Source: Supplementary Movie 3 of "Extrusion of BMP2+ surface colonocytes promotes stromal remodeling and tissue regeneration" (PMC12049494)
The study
The authors use mouse colitis, mouse colon organoids (epithelium only) and assembloids (epithelium plus stromal cells) to test what the inflammatory cytokine interferon gamma (IFN-γ) does to colon epithelial cells in different states of differentiation.

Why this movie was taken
It follows cell death live in organoids of progenitor cells, that is, mouse colon organoids grown in matrix with the full set of growth factors, which enriches for stem and progenitor cells. Left panel: untreated control. Right panel: treated with IFN-γ (the methods give 50 ng/ml). Grey is transmitted light; red should be the live marker for apoptotic cells, whose name is not given. The printed clock runs from 0 to about 13 h 11 min; the exact frame interval for this movie and the time of IFN-γ addition relative to the first frame are not stated. Scale bar 50 µm.

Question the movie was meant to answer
Does IFN-γ change the amount, timing or location of apoptotic cells in these organoids, compared with the untreated control?

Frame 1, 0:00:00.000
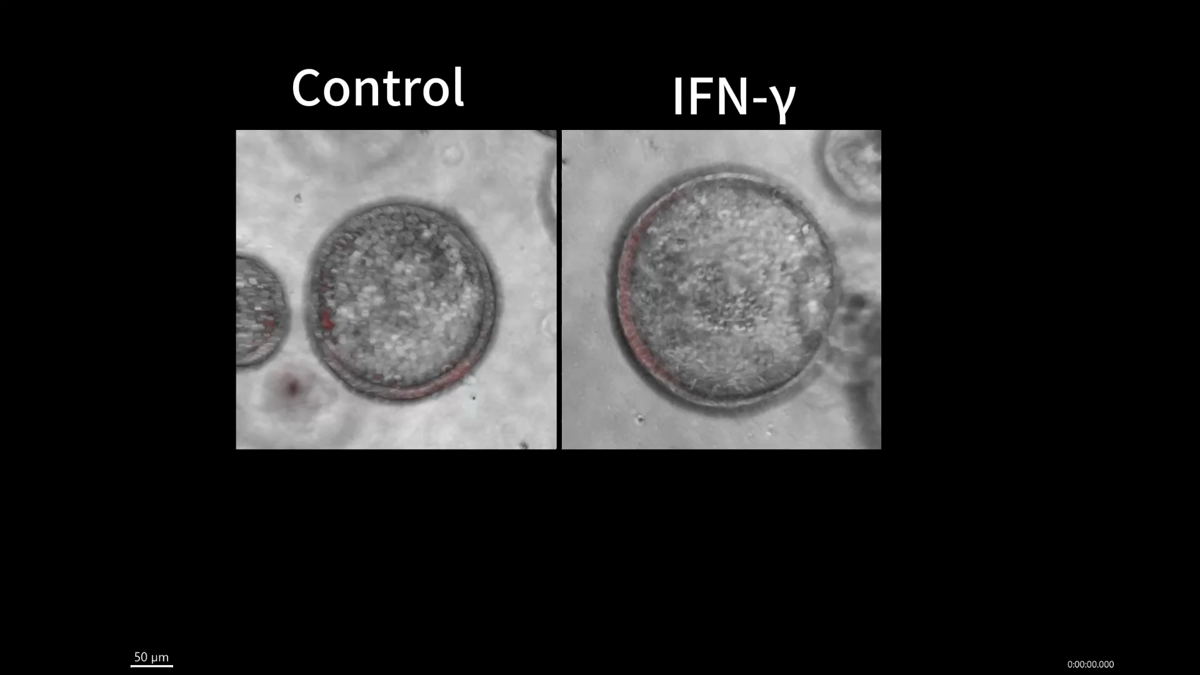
Each organoid is a closed cyst of mouse colon epithelium: one layer of polarised cells joined by tight junctions around a fluid-filled lumen, normally with the apical side inward and the basal side against the matrix. The full growth factors, typically including Wnt and R-spondin, keep most cells as cycling stem and progenitor cells, so the cyst stays round and thin-walled. Some death is normal in such epithelium; dying cells are usually extruded into the lumen while neighbours close the gap. IFN-γ acts through its receptor, JAK1/2 and STAT1. In work on mouse intestinal stem cells its effect depends on dose: high levels cause Bax/Bak-dependent apoptosis, whereas low levels raise Myc and proliferation [PMC11697299]. The movie asks whether these progenitors tolerate the signal or die from it.

At the start both epithelia are intact: the wall is smooth and continuous around most of each cyst, about 220 µm across in the control and roughly 270–280 µm in the treated one, with no collapse or heap of shed cells. The apoptosis marker forms a faint, even arc confined to one sector of each wall, with none in the matrix outside. General background haze would not be so confined, but weak dye uptake and a sector beginning to die cannot yet be told apart. The control also has a small, brighter spot at its inner edge, probably one or a few dying cells. Treatment therefore shows no clear excess of death yet, though how long IFN-γ has been present is unknown.

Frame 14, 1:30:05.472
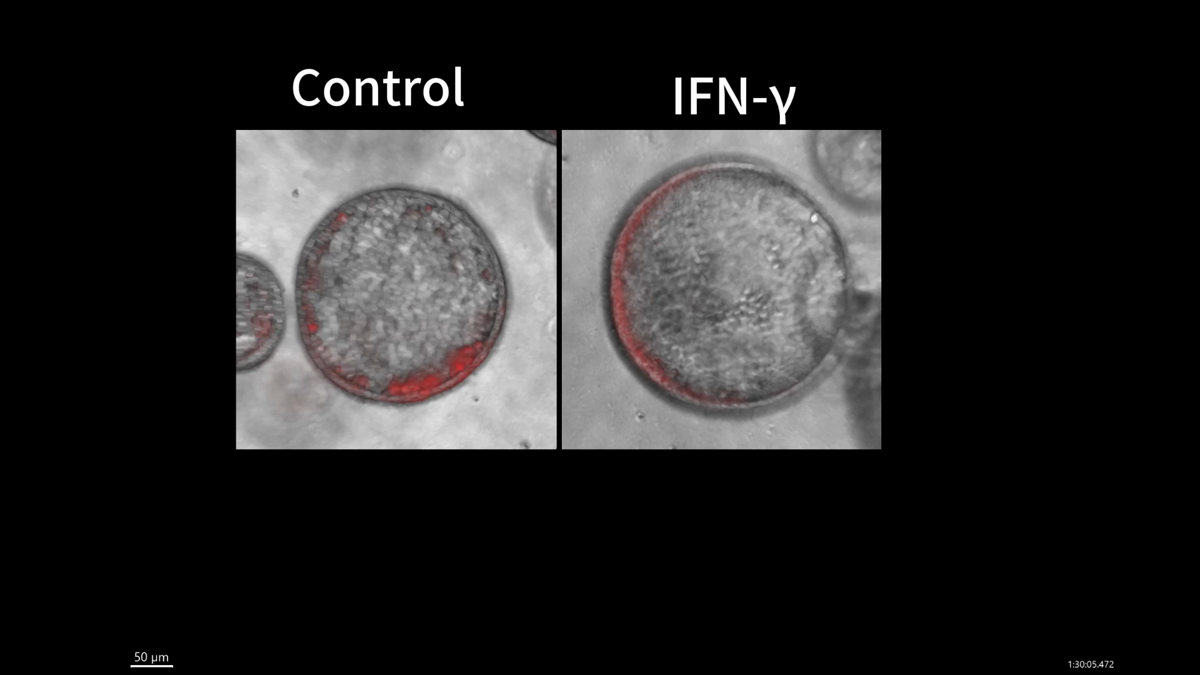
Both epithelia are holding pressure and swelling, so their barriers still work. The control cyst widens by about a tenth in 90 minutes and its wall thins. That is roughly a fifth more surface, too fast for division alone, so ion-driven fluid secretion into the lumen is probably stretching the cells. The treated cyst swells somewhat less, by about 5%.

Discrete death is so far clearer in the control. Small marker-positive spots appear one by one along its inner edge, as expected for scattered single-cell turnover. One stretch of wall, where the faint arc lay, brightens slowly, then in the last 20 minutes or so becomes a bright, clumped mass on the luminal side, while the outer contour stays closed. This suggests dying cells being shed inward, or shed material collecting there, and favours early death over mere dye uptake for the control's arc.

In the treated cyst, the arc brightens and lengthens but stays smooth almost everywhere; only by 1:30 do the first one or two small rounded bodies stand out on its luminal edge, near one end. Dye uptake and early death there remain hard to separate. IFN-γ shows no clear excess of death yet.

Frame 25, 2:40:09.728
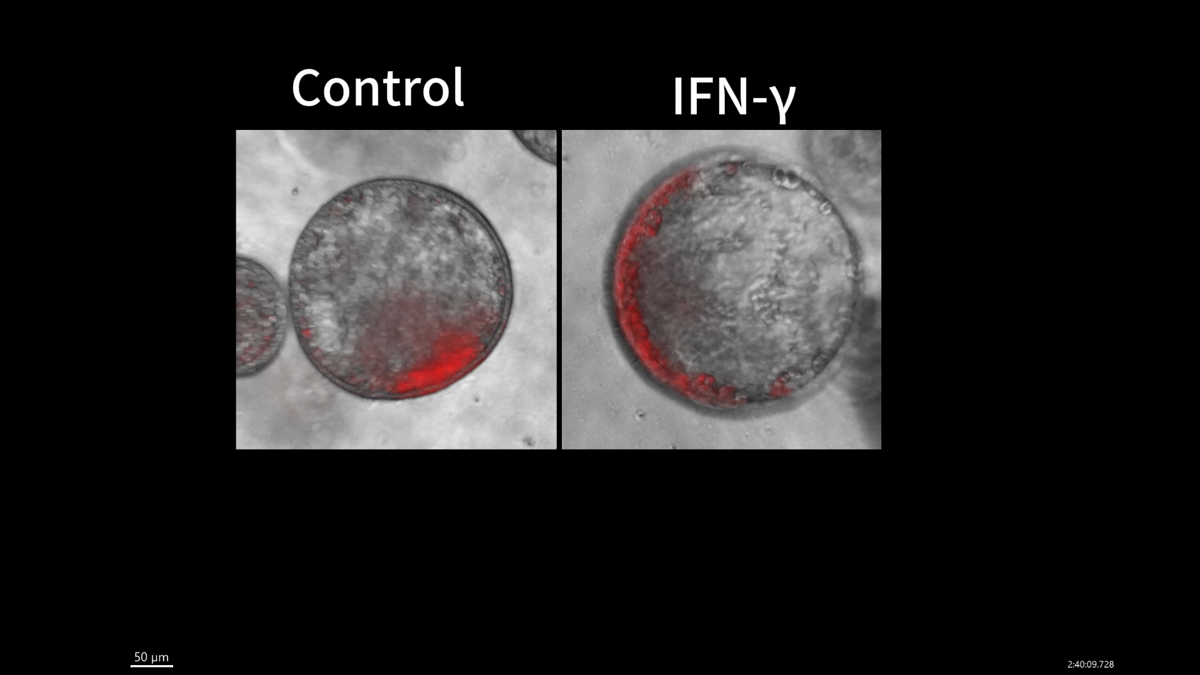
The IFN-γ-treated epithelium now loses its order cell by cell along the marked sector, the first sign in this movie that it may be failing to tolerate the cytokine. Rounded, marker-positive cells bulge toward the lumen near one end of the arc from about 1:40–1:50, and by 2:30 the lumpiness has extended along most of the arc. This makes real apoptosis likelier than dye uptake. Because the change spreads over some 50 minutes, it fits a signal passing between neighbours or cells crossing a death threshold at slightly different times, rather than one synchronous event. Similar rounded bodies with little marker appear along other parts of the wall by 2:40; they may be cells detaching before the marker rises, or blebs. The cyst still widens by about 3%, so the barrier has not grossly failed. One cyst cannot prove that IFN-γ is the cause.

The control keeps swelling, by about 5% in diameter. Its mass merges and brightens inside a smooth wall while a haze spreads inward from it, suggesting shed dead material collecting in the lumen, although out-of-focus light could add to the haze. Its wall elsewhere stays orderly.

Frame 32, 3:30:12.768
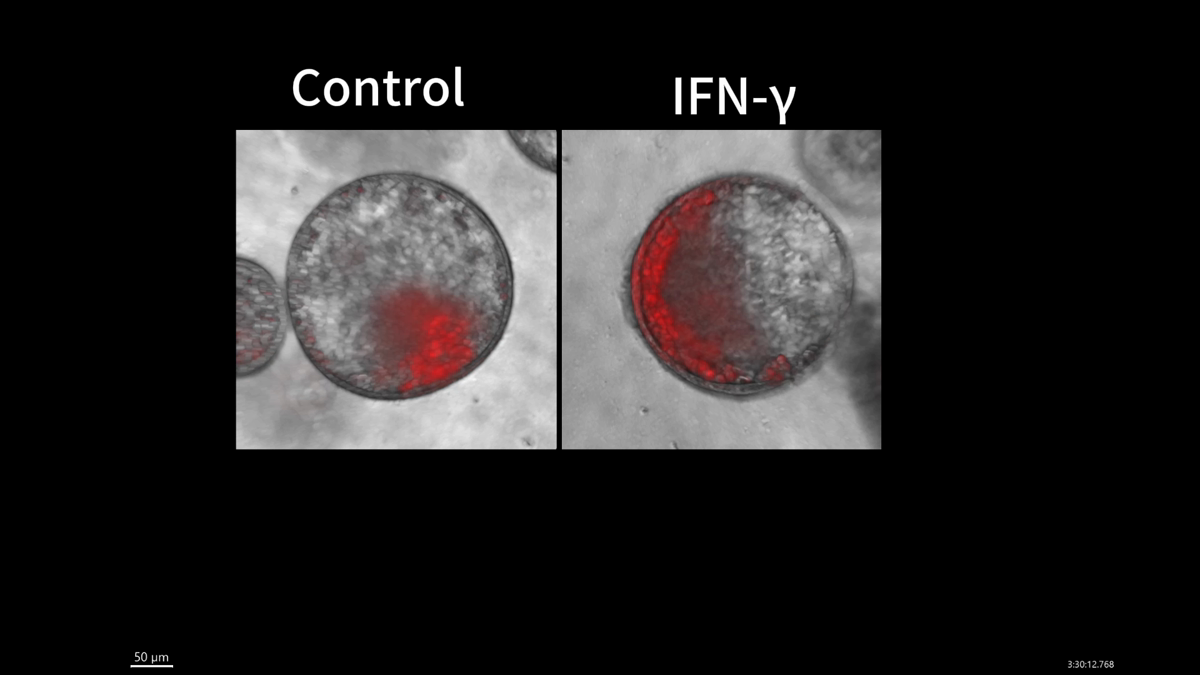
The IFN-γ-treated epithelium stops holding its volume, the first sign in this movie that its barrier may be failing. The cyst keeps its size until about 3:00, shrinks slightly by 3:10, then loses a further tenth of its diameter in 20 minutes. Altogether that is about 30% of its volume if it is near-spherical. Lumen fluid is probably escaping through gaps or loosened junctions, helped by wall tension, although no tear is visible. Healthy cysts can also deflate and reseal, so this alone does not establish an IFN-γ effect. As the wall retracts, it leaves a ragged rim against the matrix.

Death deepens before the shrinkage: marker-positive cells thicken into a lumpy band inside a thin outer contour, and a haze reaches nearly halfway across the lumen. That fits inward shedding, though wall above or below focus could contribute. The opposite wall stays mostly marker-negative.

The control still widens slightly, by 2–3%, while its marked mass comes away from the wall and loosens into granules extending inward. Its wall therefore still retains fluid despite considerable local death.

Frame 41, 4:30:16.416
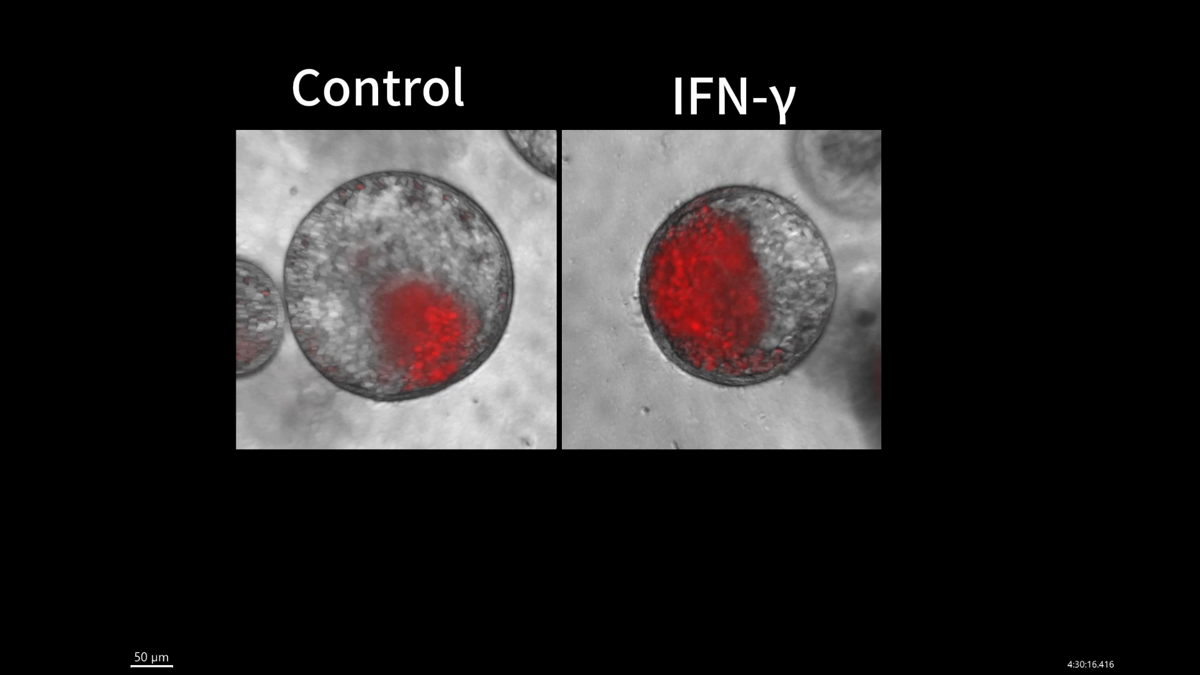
The IFN-γ-treated epithelium seems to be shedding its dying sector inward while the surviving cells keep the cyst closed. The diameter falls by about 8% in the first 20 minutes, then only about 4% over the next 40. That slowing suggests that leaks are partly resealing, or that there is less tension left to drive fluid out, so my barrier-failure reading should be softened to a partial leak.

Marker-positive cells leave their band along the wall and spread into a granular mass filling more than half the profile. Around it, a darker rim with little marker now lies where the outer contour was labelled. Neighbours probably close beneath the shed cells by actomyosin contraction, and the wall thickens as stretch is released, although shrinkage could also bring wall from above or below into view. The opposite side stays mostly marker-negative, so progenitors do not all respond alike.

The control widens by another 2% or so and its death stays confined to one compact mass with a few scattered spots.

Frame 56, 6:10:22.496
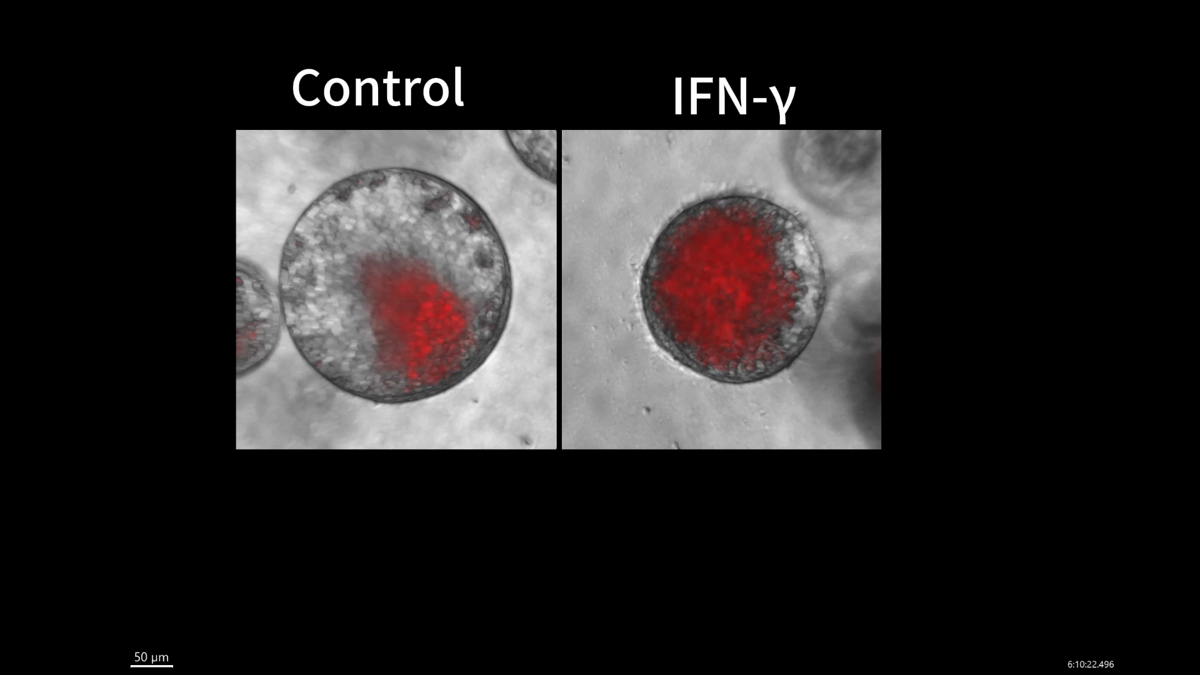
The IFN-γ-treated epithelium is now a closed shell around a lumen largely packed with dying cells, and its leak is dwindling. The cyst loses about 4% of its diameter in the first 50 minutes and 2–3% in the next 50, almost level at the end, which supports partial resealing or spent tension over continuing barrier failure.

The marker-positive mass advances steadily toward the previously spared side and fills more than half of the profile. Its smooth front breaks into rounded bodies, some with little marker, so cells there may be newly dying, or shed cells may simply be spreading through a smaller lumen. A dark, marker-poor rim widens around it, consistent with surviving cells thickening as stretch is released. Its total marker signal peaks near 5:20 and the mass then looks slightly dimmer, perhaps from dispersal or bleaching, so dimming need not mean recovery. A dark, out-of-focus body beside the cyst also shows faint marker, so some death may lie outside the main organoid.

The control widens by only 1–2%. Its mass moves a little further into the lumen without growing much, but dark clumps with little marker enlarge along the far wall, possibly cells bunching or starting to detach. Death therefore remains much more extensive with IFN-γ in this pair.

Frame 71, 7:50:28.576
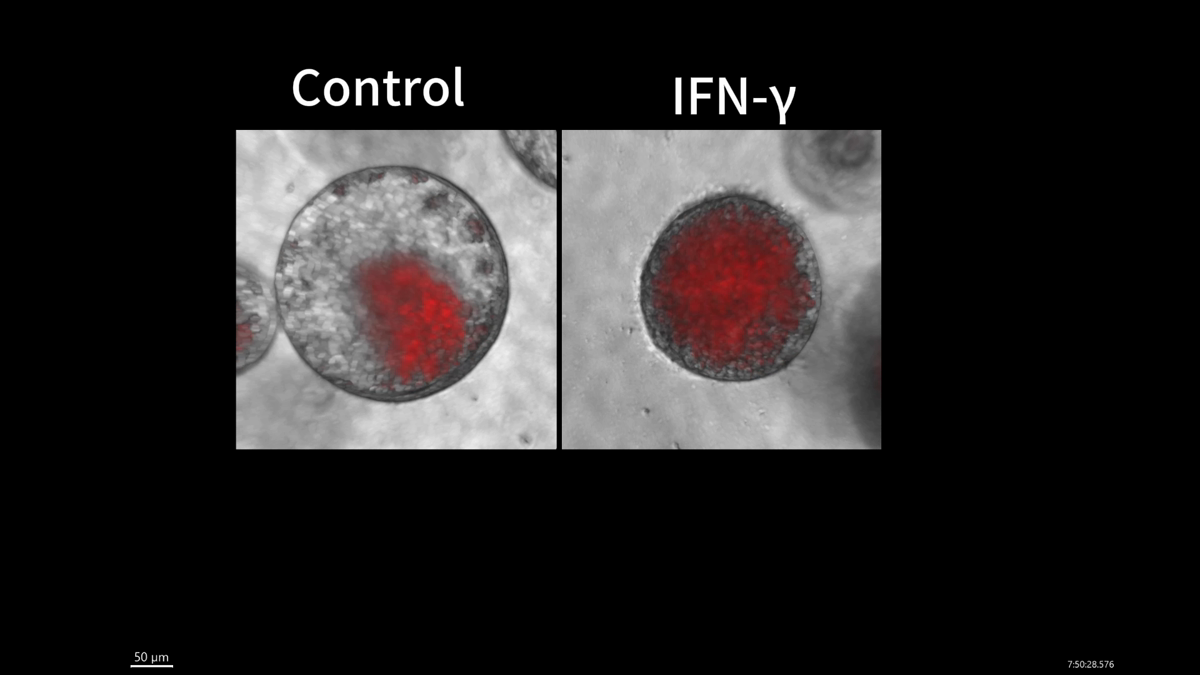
The IFN-γ-treated epithelium's last clear pocket of lumen has now filled. Rounded bodies, some with marker and some without, gather along the formerly spared side, and the clear crescent there narrows gradually, then closes mostly between about 7:10 and 7:50. The cyst loses only 1–2% of its diameter meanwhile, so further shrinkage explains little of this. Either late-dying cells of that wall are being shed inward, or the existing mass is loosening and spreading; I cannot separate these. The closed outline and continuous marker-poor rim suggest that a shell of surviving cells still encloses the dead, although an absent marker does not prove viability.

The treated mass becomes dimmer and more even while the control's mass stays bright. If both were imaged alike, this makes simple bleaching less likely and favours dispersal or breakdown of dead cells.

The control holds its volume, widening by 1% at most. Its mass rounds up slightly without spreading, and the wall clumps stay small, a few faintly marked, so its death remains local.

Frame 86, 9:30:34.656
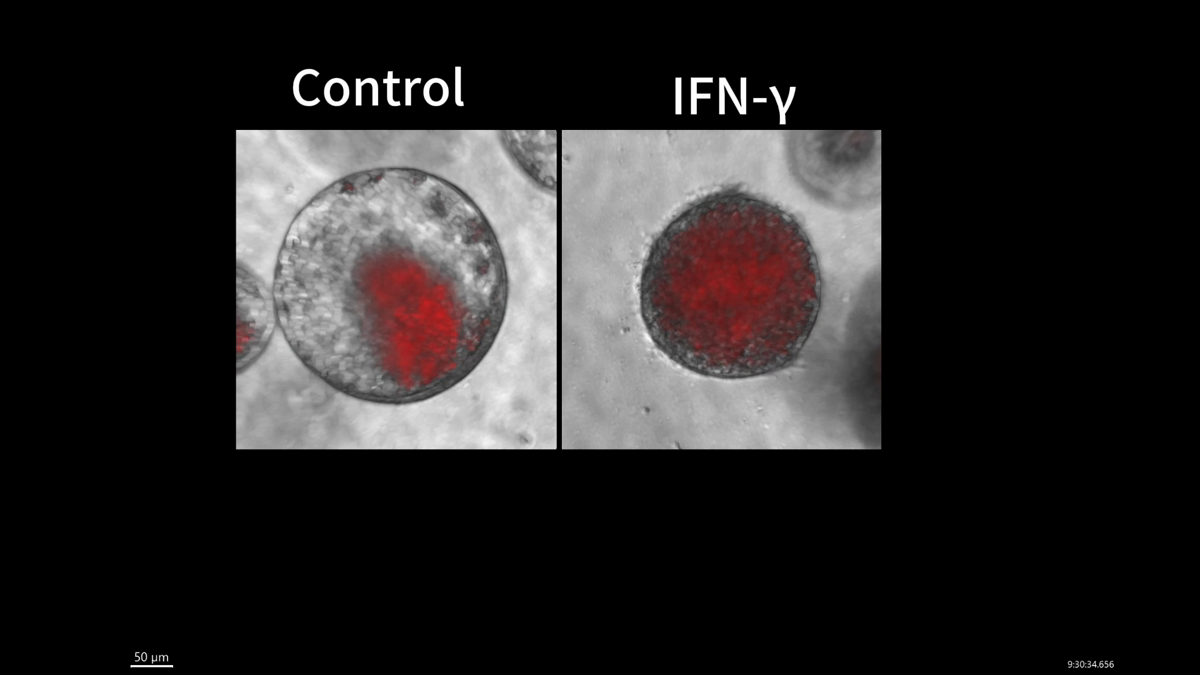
The IFN-γ-treated epithelium has reached a plateau: the main wave of shedding seems over, and what remains is a closed shell holding its dead. Its diameter stays constant within about 1%, so the leak has effectively stopped without re-inflation, probably because the packed lumen or the stressed cells no longer support net fluid secretion. The marker keeps fading gradually and evenly, while the control's mass stays bright, which again favours breakdown or dispersal over bleaching. Fine strands become clearer outside one side of the rim, perhaps matrix pulled by the shell or debris on its basal face. A neighbouring treated cyst gains faint marker, a hint that death may not be limited to one organoid.

The control also holds its size, so its earlier swelling has levelled off, with secretion and leakage probably balanced. Its mass stays compact. One small wall clump becomes more clearly marker-positive while a larger one stays mostly dark, fitting slow, single-site death rather than a spreading wave.

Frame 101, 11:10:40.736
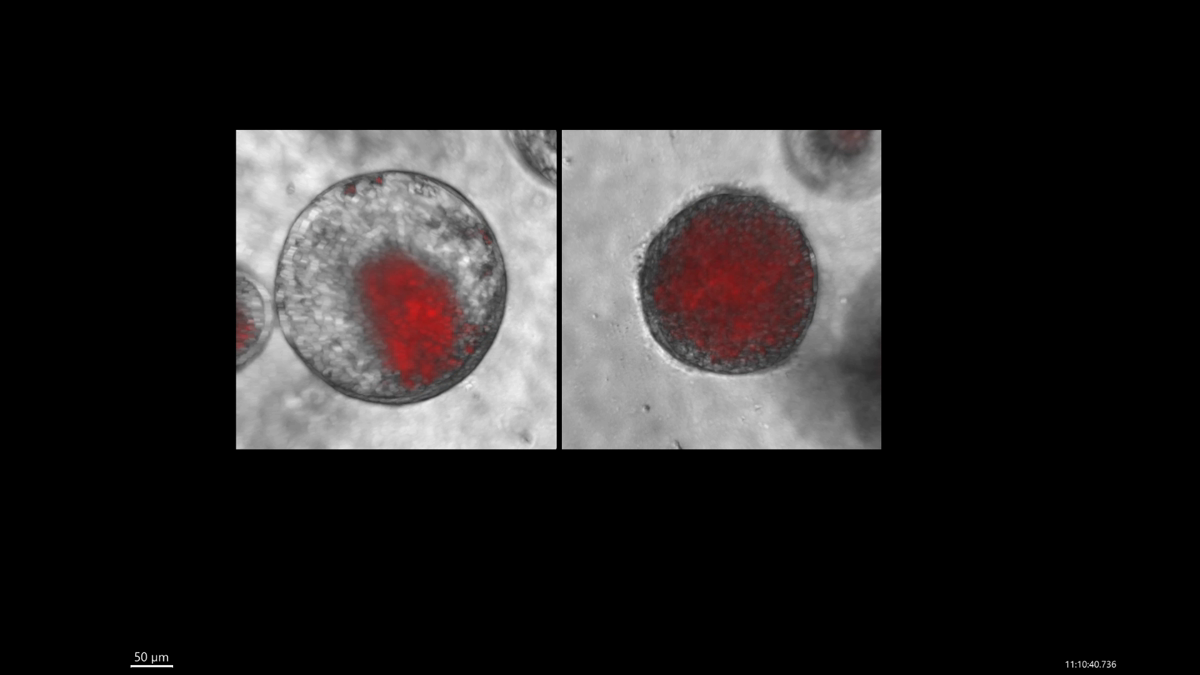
The IFN-γ-treated epithelium stays on its plateau: a closed, fluid-tight or simply slack shell around dead cells, with diameter constant within about 1–2% and no re-inflation. The surviving cells therefore show no sign of restoring a lumen in this window, though regrowth may take longer. The marker dims slightly further and its edge draws back from one side, where the marker-poor rim looks broader, perhaps as surviving cells thicken or the dead core compacts. The neighbouring treated cyst gains a clearer marker patch, supporting death in more than one treated organoid. However, a neighbouring control cyst also carries marker, so this alone does not distinguish treatments.

The control holds its size and its mass stays compact and bright. Its largest dark clump, which lies inside the wall contour, keeps its shape until about 10:20, then breaks up over 20–30 minutes into a diffuse granular band that reaches toward the next, faintly marked clump, without itself gaining marker. Loose shed material dispersing in the lumen fits this best, although cells settling back into wall above or below focus cannot be excluded. The break-up therefore gives no sign of a new death wave. The few small marked spots persist without spreading.

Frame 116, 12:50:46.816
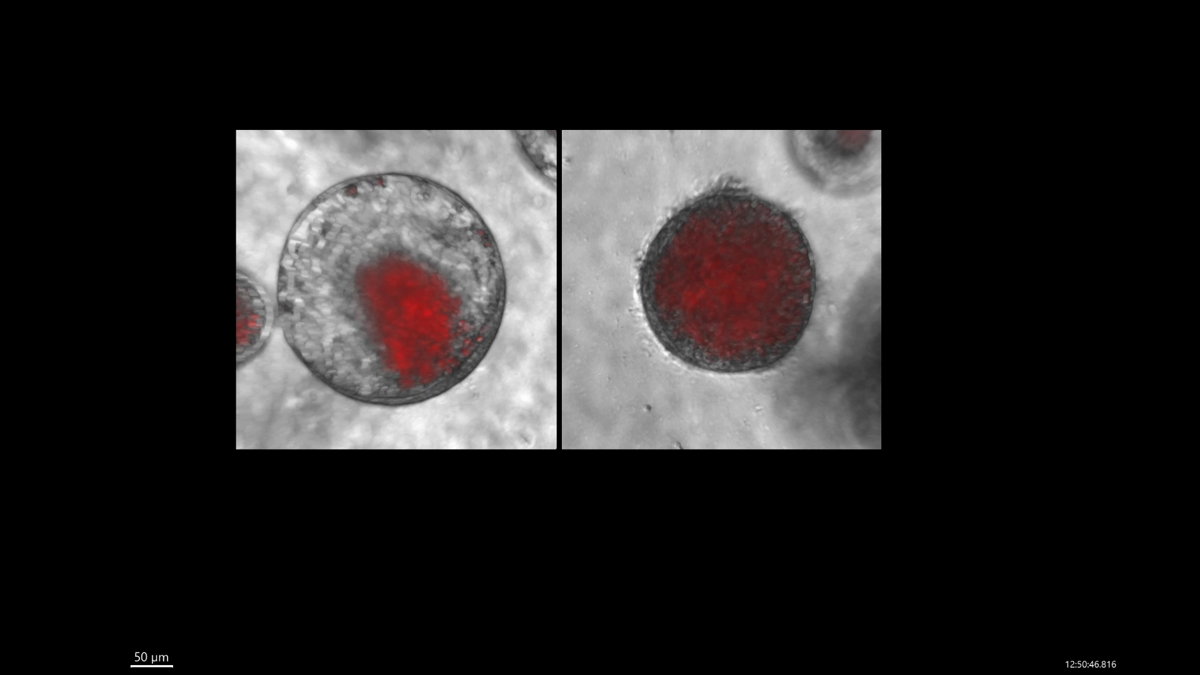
The control epithelium changes at one point: where it faces a neighbouring cyst, a small dark block of cells without marker is already visible inside the wall by about 11:30, and from about 12:20 it darkens and bulges into the lumen. The outer contour is only slightly flattened there, by 2–3 µm, and the neighbour's facing edge stays in place, so a push from the neighbour is not supported. Local contraction, or one or a few cells starting to be extruded before the marker rises, is likelier. The neighbour itself, also untreated, gains clearly more marker. The control loses only about 1% in diameter, so this is no collapse like the treated cyst's. Its main dead mass stays compact, although discrete marker-positive bodies become clearer beside it, one of them close to the wall, suggesting a little continuing death or the mass breaking up.

The IFN-γ-treated epithelium remains a closed, rounder shell, about 1% smaller, with no re-inflation. It draws back from one end and leaves a frayed tuft outside, probably tugged matrix or debris shed basally. The marker dims slightly further.

Over the movie, treated progenitors die across far more of the cyst, with mass shedding and shrinkage, whereas control death stays mostly local. One main organoid per condition cannot establish causation.

